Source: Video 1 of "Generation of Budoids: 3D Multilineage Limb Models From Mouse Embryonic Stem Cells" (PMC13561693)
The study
A methods paper. The authors treat mouse embryonic stem cells (129/SvEv line) in flat culture for 7 days with a sequence of media intended to steer them towards cell types of the developing limb bud, then use these cultures to make free-floating organoids.

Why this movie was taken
It is a reference for the flat culture stage. Single-panel brightfield time-lapse, no fluorescent marker. Cells are seeded on day 0 on gelatin (protocol: 40,000 per well of a 12-well plate) in a low-serum-replacement medium (NNE). Media changes are at 1 day 0 h (fresh NNE), 3 days 3 h (NNE with BMP-4 and SB 431542) and 5 days 1 h (NNE with BMP-4, FGF-10 and CHIR-99021); wells are washed at each change. The printed clock gives days and hours of the protocol; the usable frames run from 2 days 5 h to 7 days 1 h. Scale bar 500 µm.

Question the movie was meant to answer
How do the cells' shape, arrangement and coverage of the dish change over the induction, and when?

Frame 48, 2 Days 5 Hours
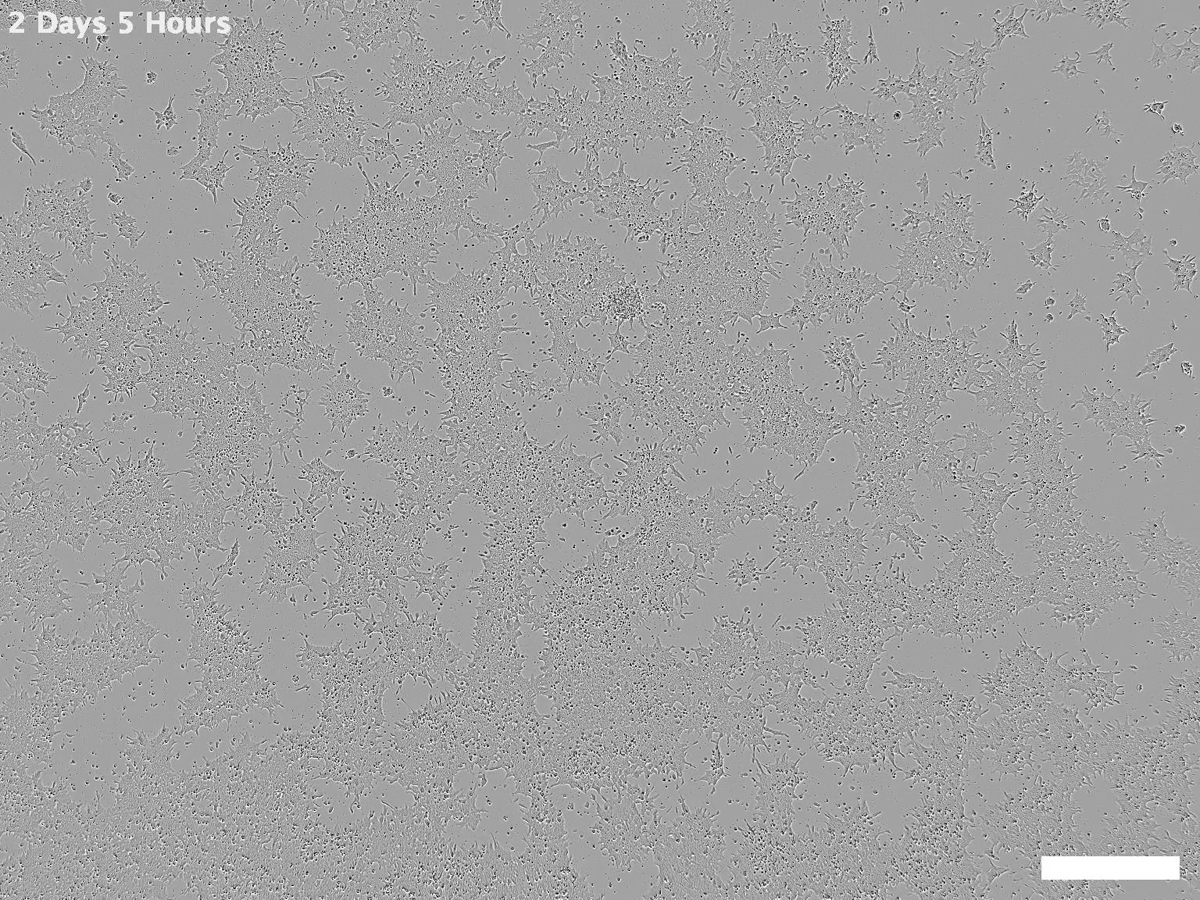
The system is a population of mouse embryonic stem cells being pushed out of pluripotency on gelatin. Such cells adhere to one another through E-cadherin and, in self-renewing conditions, typically pile into compact domes. When self-renewal support is withdrawn, they generally flatten and become responsive to lineage signals. Here the signals come in sequence. BMP-4 with SB 431542, which blocks Activin/Nodal/TGF-β receptors, should favour surface ectoderm over neural or endodermal fates. FGF-10 and CHIR-99021, which activates Wnt signalling by inhibiting GSK3, should then add limb-bud-like cues. The movie asks how cell shape and coverage change along the way.

At 2 days 5 h the cells have had only NNE, with BMP-4 still about 22 h away. They already form thin, spread colonies, many linked by bridges into an irregular network. Spiky protrusions around colony edges show cells gripping and probably exploring the bare gelatin, while their neighbours hold the interiors together. This fits exit from naive pluripotency, though brightfield cannot establish identity. Coverage runs from nearly continuous sheet to isolated small clusters, probably reflecting uneven seeding. Many small, rounded bodies lie on the colonies and between them; some may be dividing cells, but those on bare gelatin are more likely dead or detached cells, suggesting that growth and loss occur together.

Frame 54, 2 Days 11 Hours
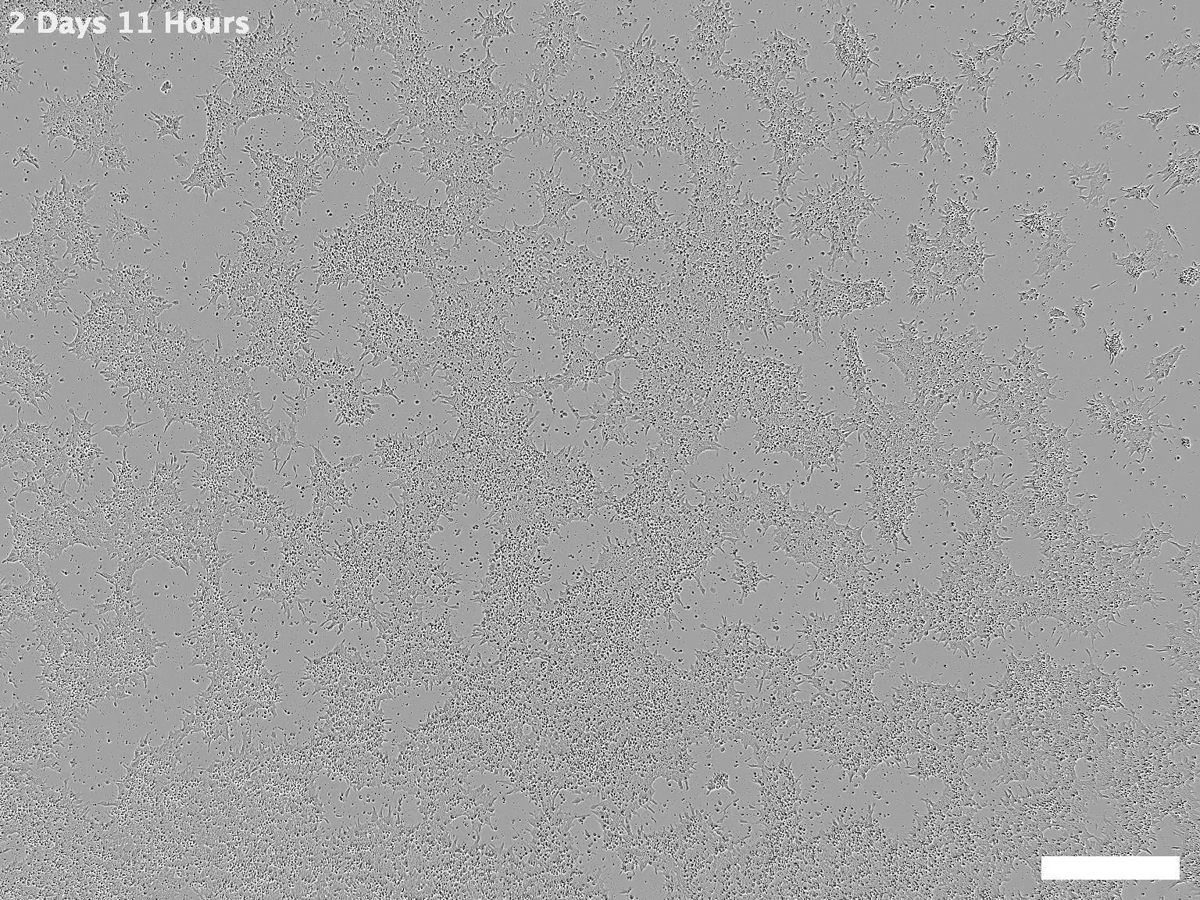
The population is crowding faster than it spreads: over these six hours coverage rises only from about 65% to 72% of the field, while rounded bodies on the colonies nearly double in number. Proliferation must contribute, since mouse embryonic stem cells commonly divide about every 12 to 15 hours, but that would add only about a third more cells in this time. Many cells are therefore probably rounding up, loosening or dying on top of the layer, although a change in contrast could exaggerate the count. Spiky margins persist and colonies shift locally, with some gaps narrowing and others remaining or reshaping, so cells at the edges are still motile but not advancing as one front. The small clusters in the sparse region stay mostly separate.

One compact clump in a central colony was absent two hours before this interval began, so it is probably a floating aggregate that landed. It broadens and blends into its surroundings as its cells spread or scatter. More small bodies also lie in gaps that stay open, suggesting continued cell loss in medium not replaced since day 1. All of this precedes BMP-4, so it reflects growth, adhesion and survival in NNE alone.

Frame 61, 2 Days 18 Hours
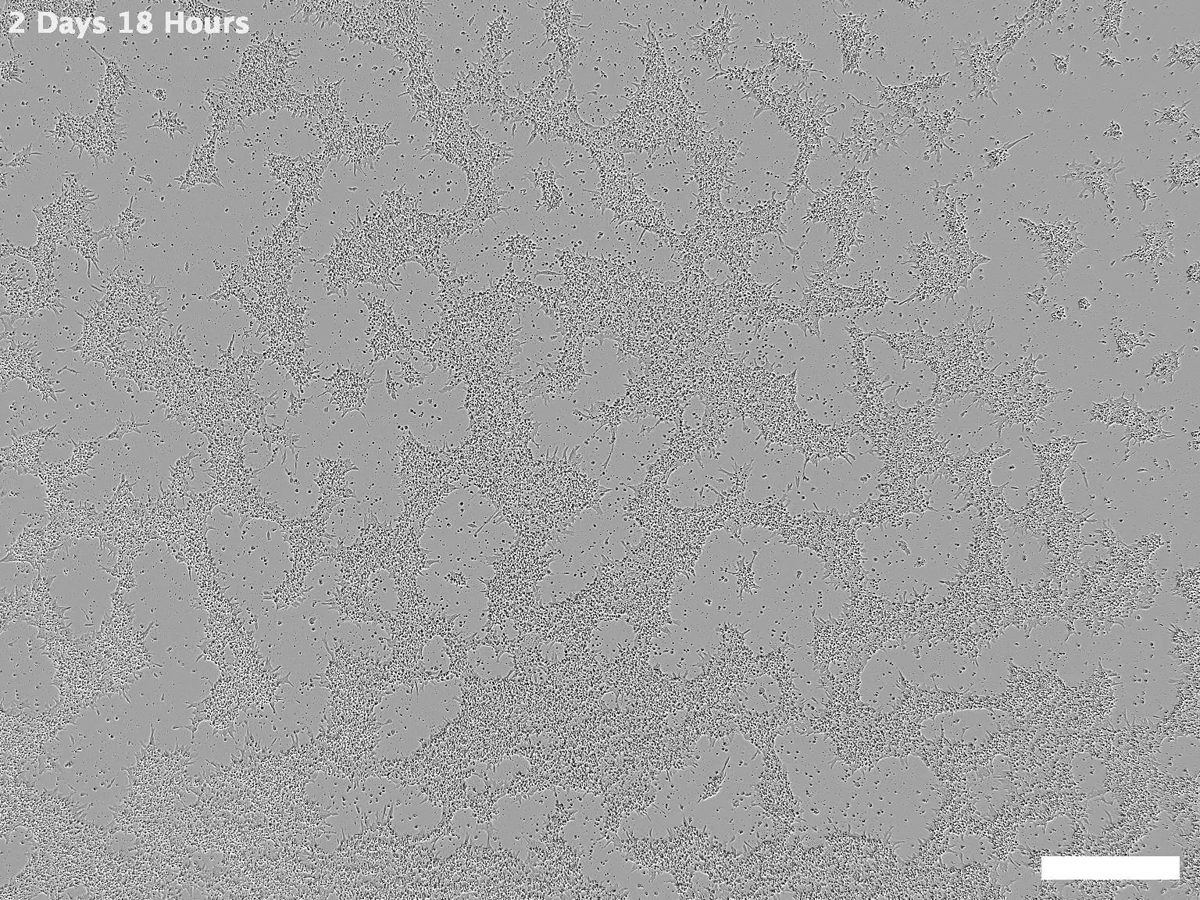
The sheet is pulling itself together: cells gather into dense cords and bare gelatin opens between them, so coverage falls although no medium has changed. In the central region, small gaps widen and merge from about 2 days 13 h, and new holes appear in what had been continuous sheet. By 18 h many gaps have smooth, concave rims, the shape expected of an edge under tension. Cell-cell adhesion and actomyosin contractility are probably now outcompeting the grip on gelatin, much as a liquid film dewets a surface. Thin spikes persist on many margins, so some cells still hold the substrate or are being drawn out as neighbours retract.

Cell death could also thin the sheet. Rounded bodies keep accumulating on the colonies, and some are probably dying cells, but the thickening cords point mainly to redistribution. Coverage turns from gain to loss only in this interval, so retraction did not cause the earlier crowding, which came while the colonies were still gaining ground. The sparse clusters stay mostly separate, and BMP-4 is still about nine hours away, so it cannot be the trigger.

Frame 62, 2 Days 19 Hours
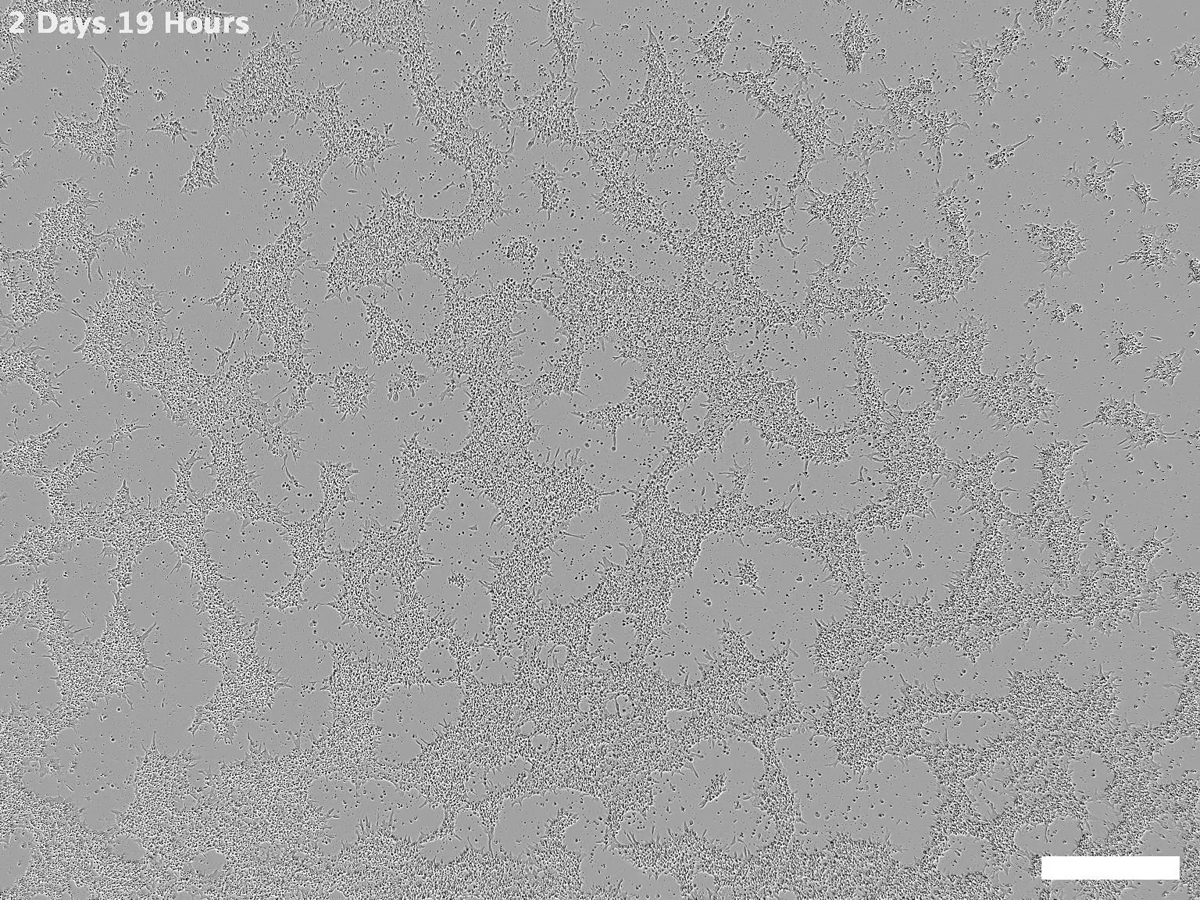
The sheet is still drawing itself into cords, and this hour shows it failing inside as well as at its edges. In the dense lower-central sheet, at least two small, rounded holes open where cells were continuous an hour ago, while several nearby holes widen. Sheets under tension commonly rupture at weak spots, so contraction probably pulls neighbours apart where gelatin grip or cell-cell contact is poorest. Local death could start such a hole, but does not readily explain the widening.

In the upper left, a cord connecting two colonies thins and appears to part. A long process reaching into a central gap shortens and ends in a rounded tip, which supports my suggestion that some spikes are anchored tails drawn out by retreating cells rather than exploratory protrusions. Most of the network nevertheless keeps its layout, and many rims stay spiky, so substrate adhesion is weakened but not lost.

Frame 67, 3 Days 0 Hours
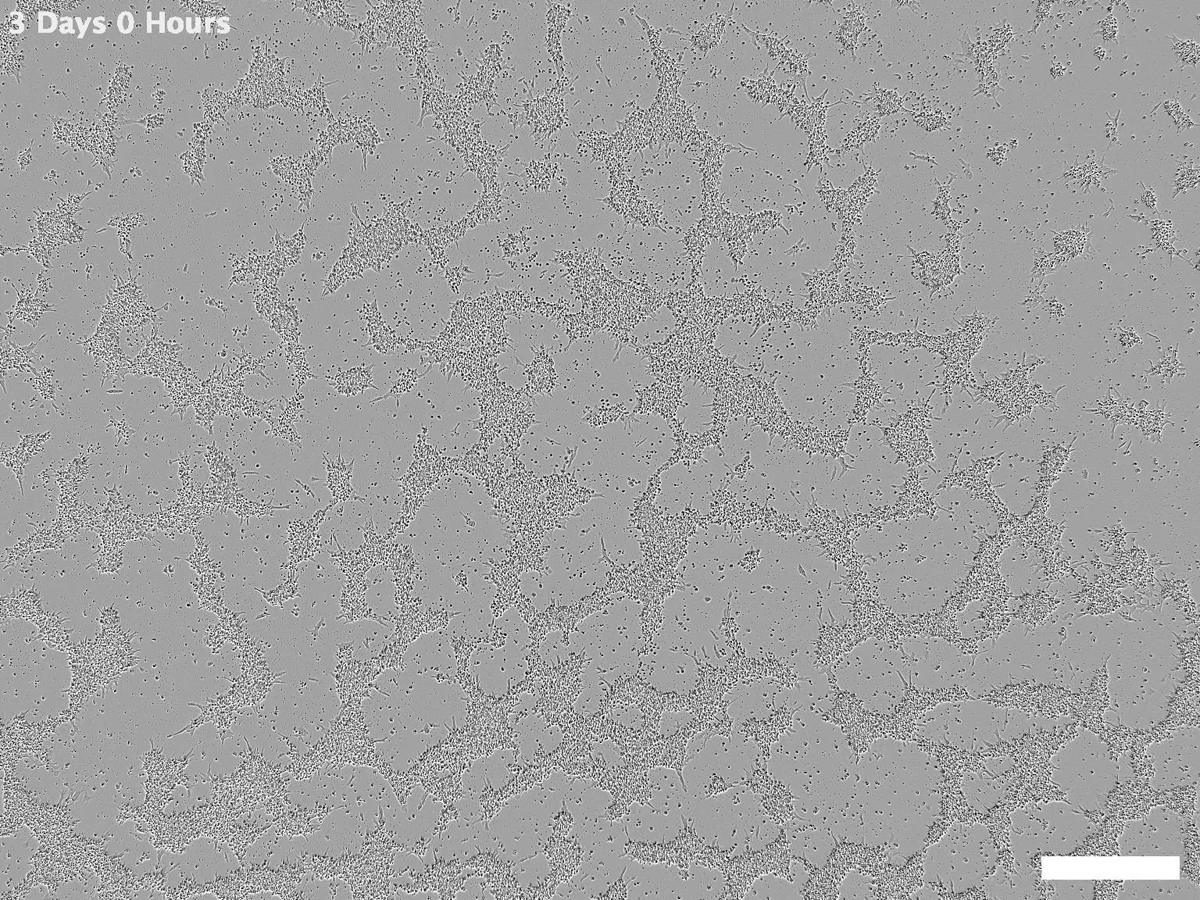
The retraction has now converted most of the remaining sheet into a network of narrow cords. In the lower field, holes appear and enlarge hour by hour, until the continuous layer is mostly gone by about 2 days 23 h, and coverage drops to little more than half the field. The network is also beginning to fragment: a bridge between two colonies on the left parts, and in the lower right a horizontal cord thins and then separates. Contacts form too. Two neighbouring arms on the right meet, join and are drawn into a tight X-shaped junction, as expected of cohesive cells under tension.

The cords now narrow as the gaps widen, so redistribution alone no longer explains the thinning easily. Cells may be stacking upward, which brightfield cannot measure, or being lost. Loose bodies are no denser in gaps that stay open than they were at 19 h, so they do not settle the matter, but this induction is reported to show high cell death by day 3 (PMC12662206), which makes substantial loss likely. Exhausted medium, last replaced at day 1, may weaken survival and adhesion. BMP-4 is still three hours away.

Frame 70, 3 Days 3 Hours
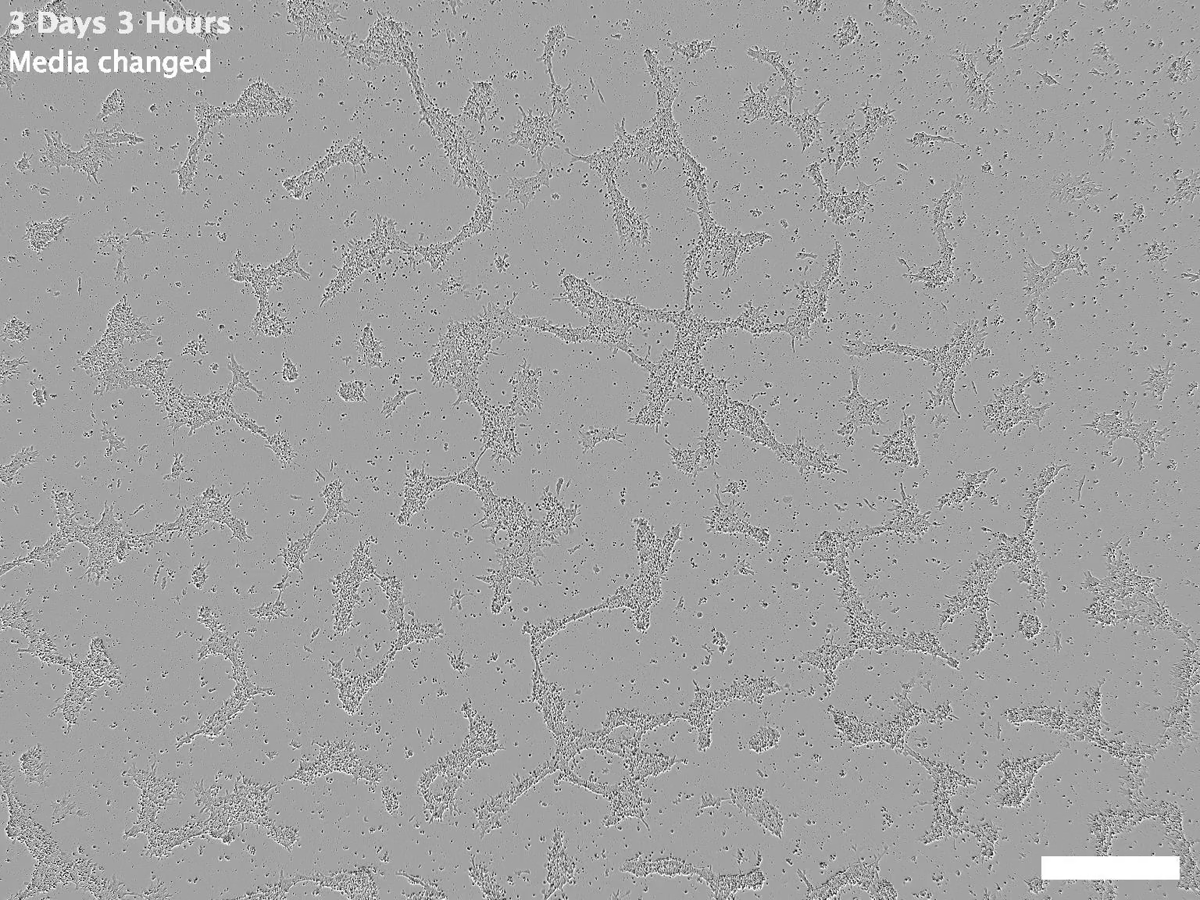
The culture has abruptly lost much of its cell mass at the medium change. Until 3 days 2 h the network only kept fragmenting slowly: a bridge in the lower centre parted and one arm of the X-shaped junction broke away as an island. Within the next hour, cords across the whole field became narrower and sparser, several connections disappeared, and coverage fell from about half the field to a third. So sudden and widespread a loss points to washing, which probably sheared off cells whose grip on gelatin or on neighbours was already weak. BMP-4 and SB 431542 have had too little time to be a likely cause through changed cell fate.

The remaining cords look less densely granular, and rounded bodies on them fall by about half. Many of these were probably dead or dying cells, since high cell death is reported at this step of the induction (PMC12662206), although some living cells may have been stacked there too. Several surviving strands are straight and taut, so the remaining cells still cohere and pull, perhaps joined by a brief contraction on handling. Many small bodies remain on the gelatin, so the wash cleared them incompletely.

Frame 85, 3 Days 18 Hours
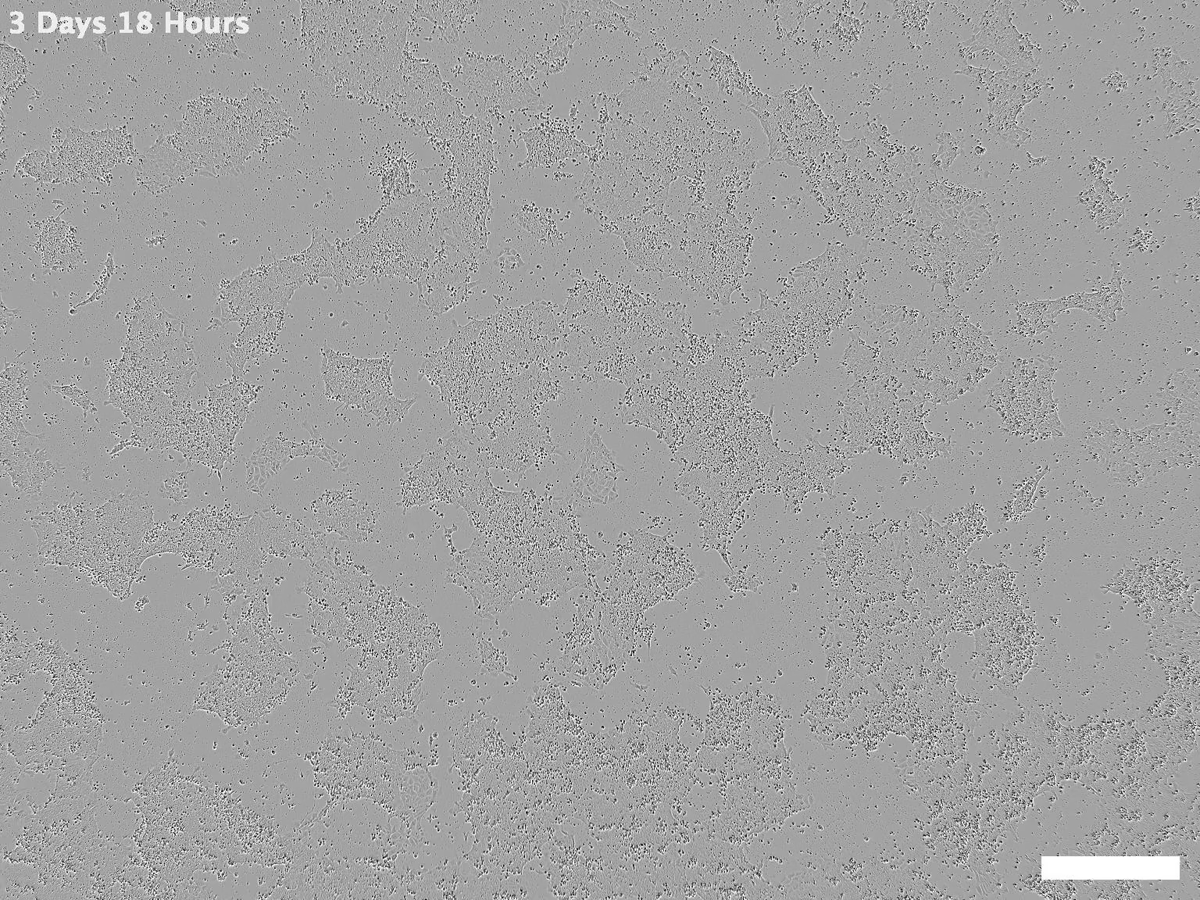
The population has reversed from pulling together to spreading, so cohesive cords become broad, thin sheets. At first the old behaviour persists: by 3 days 6 h several bridges have parted and cords shorten into stubby, spiky islands. Coverage is flat until then, starts to rise at about 7 to 8 h, and the islands visibly widen through 10 h. Their spikes give way to smoother, broader margins, and neighbours meet and fuse; in the lower right, separate islands become one large patch by 18 h.

Cells probably now grip gelatin more strongly relative to the tension between them, so the sheet "wets" the dish again. Coverage grows about 1.6-fold, which a single round of division could supply, so division and flattening probably share the gain; the early change of margin shape points to real spreading. In pluripotent cultures, BMP-4 can promote flat, epithelial-like cells, and the delay of about four to five hours fits a transcriptional response. Fresh medium could also restore adhesion, and without a control the two cannot be separated. Fine cell outlines in some thin patches suggest an epithelial arrangement, not proven surface ectoderm. Many rounded bodies on the sheets may be dying, loosely attached or dividing cells.

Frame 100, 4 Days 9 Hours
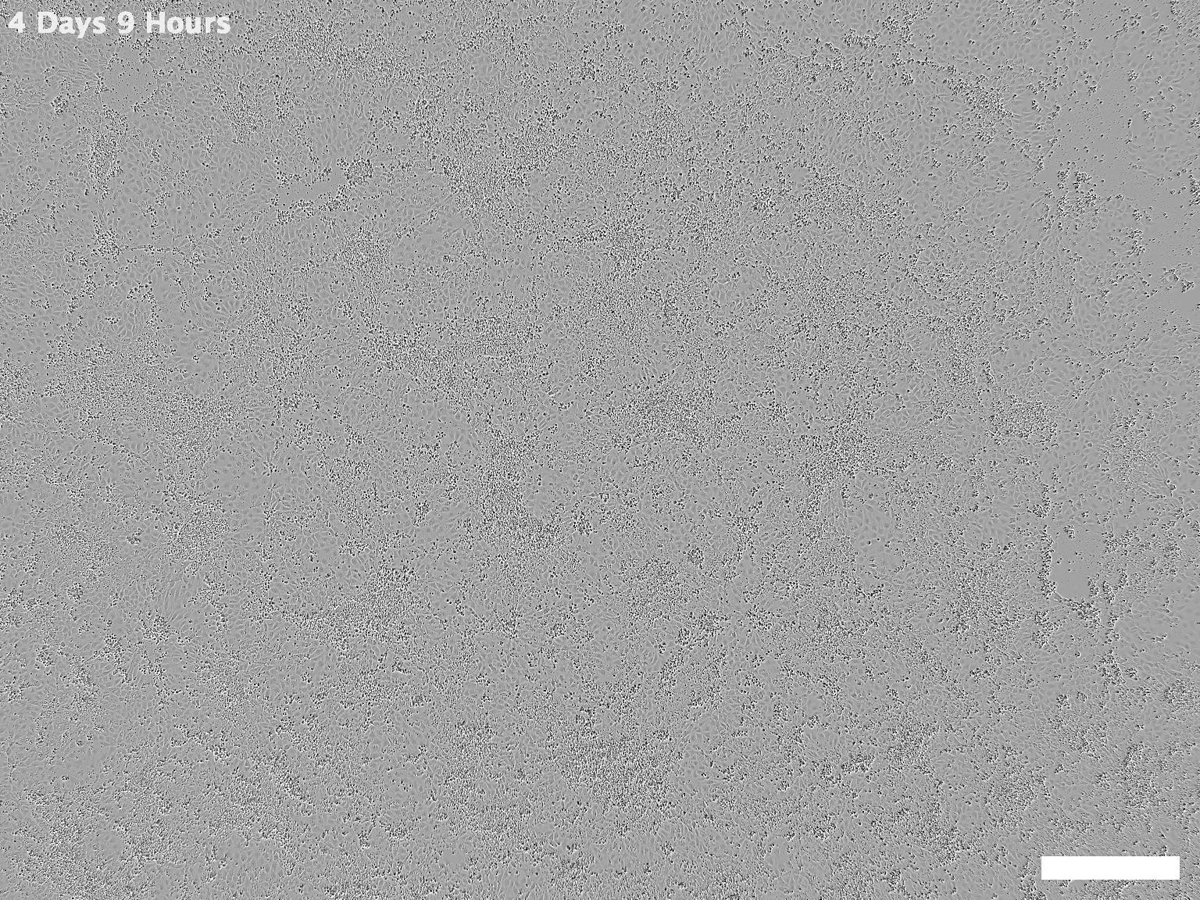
The separate sheets have fused into a nearly continuous layer of flat, polygonal cells that now behaves much like an advancing epithelium. By 3 days 20 h margins push thinly into the gaps, and by 4 days 2 h most gaps have closed. One rounded gap in the lower right shrinks from all sides and is sealed by 9 h; openings survive mainly along the right. Closure is probably driven by crawling edge cells, with division adding cells behind them. Coverage gains about what one doubling could supply, but the cells' broad outlines show that flattening also matters.

The layer is uneven: pavement-like zones lie between crowded patches of smaller-looking cells. Loose rounded bodies line the remaining rims, probably swept there by advancing edges. The pavement fits BMP-4 with Nodal/TGF-β blockade, but does not prove surface ectoderm. Fresh medium remains a rival: after the day 1 change, retraction became clear only about 36 h later, a point not yet reached.

